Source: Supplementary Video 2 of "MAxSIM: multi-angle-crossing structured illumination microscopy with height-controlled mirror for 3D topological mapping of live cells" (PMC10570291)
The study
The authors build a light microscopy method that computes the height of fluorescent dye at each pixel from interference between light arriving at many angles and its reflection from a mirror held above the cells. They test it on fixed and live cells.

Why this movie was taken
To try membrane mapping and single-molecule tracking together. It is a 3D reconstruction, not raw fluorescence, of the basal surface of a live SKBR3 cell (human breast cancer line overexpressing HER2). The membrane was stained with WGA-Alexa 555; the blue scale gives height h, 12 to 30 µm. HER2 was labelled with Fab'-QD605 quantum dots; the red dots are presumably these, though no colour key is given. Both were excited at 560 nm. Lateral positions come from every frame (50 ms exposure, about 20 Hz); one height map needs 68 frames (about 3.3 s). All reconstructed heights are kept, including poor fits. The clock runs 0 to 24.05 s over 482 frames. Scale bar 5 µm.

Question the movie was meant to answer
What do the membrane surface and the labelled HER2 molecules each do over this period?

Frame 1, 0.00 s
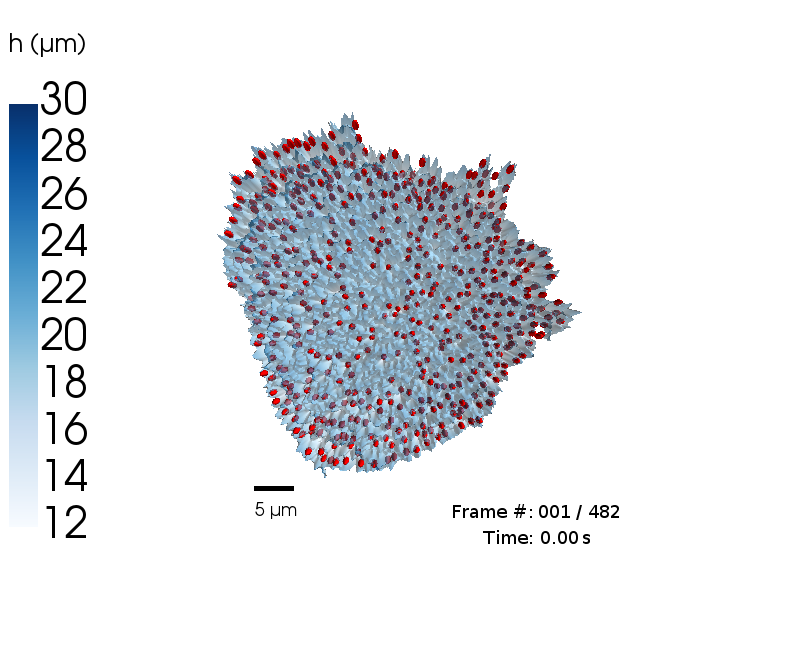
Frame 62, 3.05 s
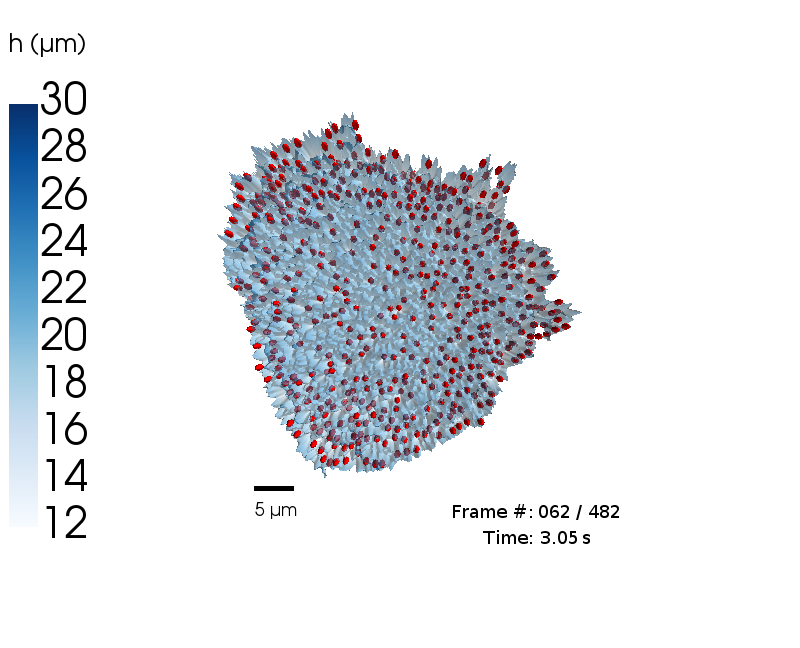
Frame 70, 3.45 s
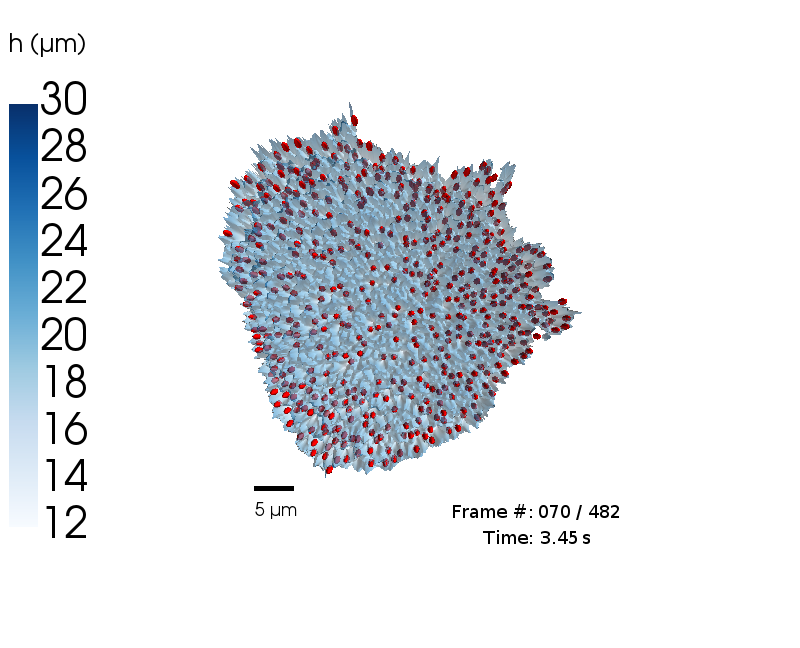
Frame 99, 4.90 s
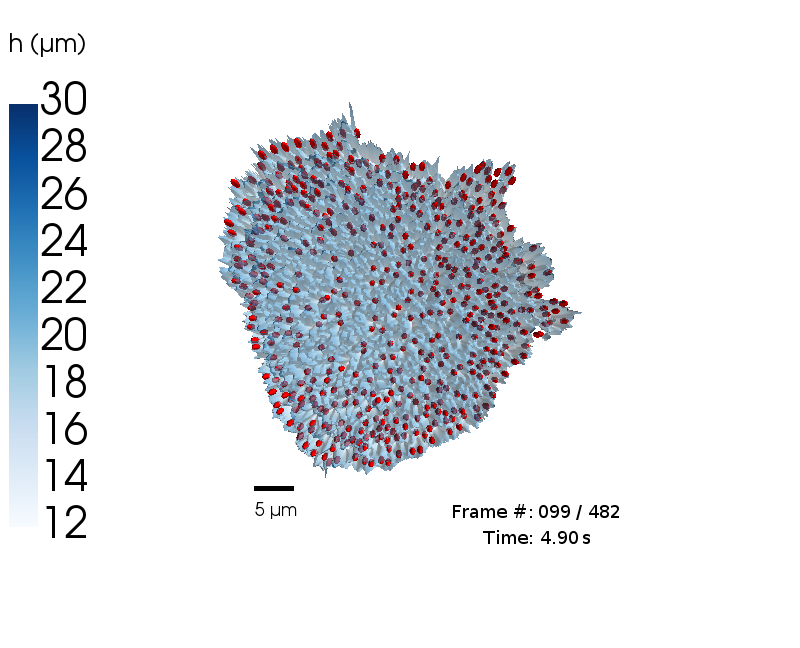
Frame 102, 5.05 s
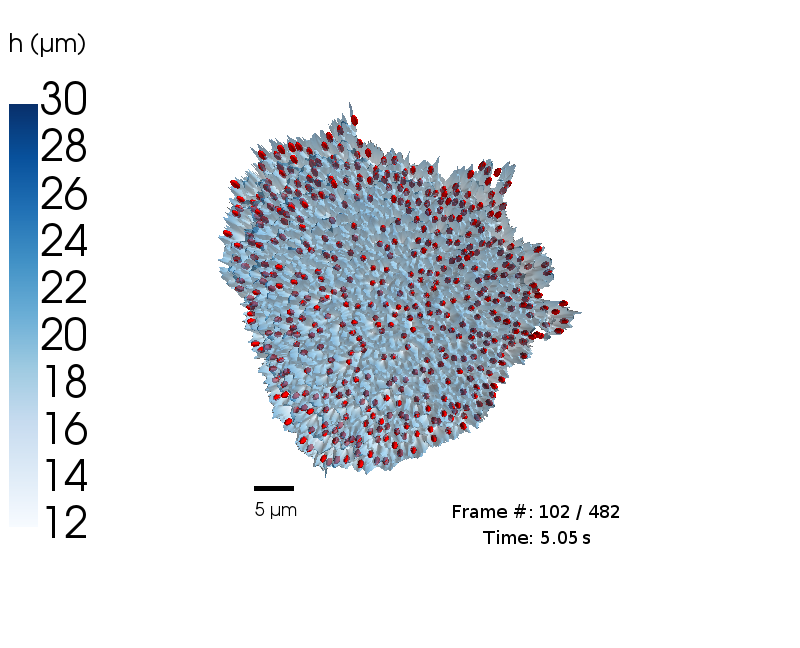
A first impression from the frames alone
A subset of HER2 positions stays fixed for 24 s and hardly ever goes dark, inside a field that otherwise turns over. Seen and measured in the notes: at least 58 sites are marked within about half a micrometre in over 80% of frames, against at most 40% by chance. The site near the cell centre is marked in about 98% of frames, through all seven height maps. Known: a single quantum dot normally blinks, and other work reports an immobile HER2 fraction. Inference: near-continuous occupancy fits several dots at one place (receptor cluster, endocytic structure or aggregate) better than one held receptor. Stuck dots or fixed camera pixels are not excluded.

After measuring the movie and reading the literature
Some marked HER2 spots stay put throughout
On one live breast cancer cell, about sixty spots are marked as labelled HER2 receptors in over 80% of frames for 24 seconds, but they are the top end of a continuous range and nothing in the movie shows whether each spot holds one receptor, several, or only membrane stain.

On this one live SKBR3 cell, some positions labelled as HER2 are marked again and again for 24 s. The tests that would say what sits there, raw brightness traces and a stain-only control, cannot be run: raw images are on request only, and neither other movie shows dots.

Sixty-three of 801 candidate sites are marked within 0.5 µm in over 80% of frames, against none in displaced-dot controls, where the best reaches 39-48%. The near-central site scores about 96% and moves less than 1 px across all seven height maps. The first reader's count is right.

Two parts of the wording are not. There is no separate 'subset': occupancy runs smoothly from rare to constant. And 'hardly ever dark' fits only a few. With each site recentred in every map, to allow for the view shifting, 10 of 63 stay above 80% in all seven maps within 0.25 µm, and only 2 above 90%. Nor does the remainder simply turn over, since even rarely marked positions recur. I saw no spread of the kind that simulated diffusing receptors produce, although the simulation lacked the detector's minimum spacing.

Part of the flicker follows the illumination scan. At sites marked 70-90% of the time, the on and off pattern repeats between scans (correlation 0.116, sem 0.006), with a six to seven frame rhythm. The effect is weak at the steadiest sites and near zero at rarely marked ones; random shifting removes it. So some darkness is a matter of light angle, but most is not. That interference with the mirror is the cause is my inference, untested.

Persistent sites also sit at slightly lower reconstructed height than points nearby (p = 0.0005, though only 23 of 36 sites exceed the nearby mean). Bright membrane-stain spots could do this, and so could dots whose own light alters the height fit. Stain and dots were excited together, so stain spots accepted as dots remain a live rival beside a held receptor, a dot stuck to glass, or several dots together. The movie cannot choose.

The paper plots compact summed trajectories for this cell without quantifying mobility (Fig. 4c,d). An immobile HER2 fraction of about 40% is published (PMC8217238), and earlier tracking with HER2 Fab-QD605 attributed apparent clusters to membrane geometry rather than aggregation (PMC5023959). The sites are real as marks, ordinary as biology, and their cluster reading is undecided.

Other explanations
Shares overlap and are judgements, not measurements.
1. Several quantum dots at one site (cluster, pit, aggregate): about 25%. FOR: one dot normally blinks (established knowledge); a few sites are dark only 1-2 frames at a time at 4 px. AGAINST: only 2-3 of 63 sites stay above 90% in all seven maps under tighter tolerance; no gap in occupancy; neighbours can fill gaps.
2. One held HER2, or one dot stuck to glass: about 25%. FOR: low label dose, 0.2 nM; a published immobile HER2 fraction. AGAINST: over 95% marking is unusual for one dot.
3. WGA-555 puncta accepted as dots: about 30%. FOR: stain and dots excited together. Persistent sites sit at locally lower reconstructed height in Video 3: hue 0.379 against 0.354 ± 0.008 at random points 5-12 px away, p = 0.0005, and occupancy tracks hue across inner candidates (rho 0.39). AGAINST: only 23 of 36 sites exceed the nearby mean; registration approximate; hue is an indirect height; a real dot's light would also alter the height fit.
4. Fixed camera pixels: under 5%. Centres jitter; not excluded for the very steadiest.
5. Perspective drawing: shifts peripheral sites at map changes, so central sites look most fixed. It biases ranking but does not create sites.
6. Chance in a crowded field: rejected.

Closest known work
PMC8217238 (opened, passages; nearest): FRAP shows ~40% of HER2 immobile without oligomerising treatment, and single-molecule tracking counts an immobile fraction. Same: held HER2 is ordinary. Differs: BT-474, HEK293 and HeLa cells, no quantum dots.
PMC5023959 (opened, passages): HER2 Fab-QD605 single-receptor tracking in overexpressers including SK-BR-3; most HER2 in elongated clusters was 'not entirely stationary' and the clusters were attributed to confined membrane geometry, not aggregation. Same: probe and cell line. Differs: no 24 s site occupancy.
PMC7344305 (not opened; opening of abstract): QD-labelled ErbB2 in SKBR3 relative to actin.
Left as new: only the occupancy numbers and the partial scan-step locking for this one movie; neither is a biological finding.

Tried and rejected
Chance recurrence: rejected. Edge effects as source: 16% of the 63 sites lie within 12 px of the edge against 33% of the area. Whole-cell scan rhythm in dot count: not found (phase-mean sd 5.4 against 4.6 expected). Whole-cell coherent flicker: band correlation near zero beyond 4 µm. Locking at rarely marked sites: not found. Strict map-to-map persistence: of 58 map-1 sites above 80%, 38-53% qualify in each later map and 10 in all (2 px occupancy, linked within 7 px; chance link 12% per map). Two runs failed.

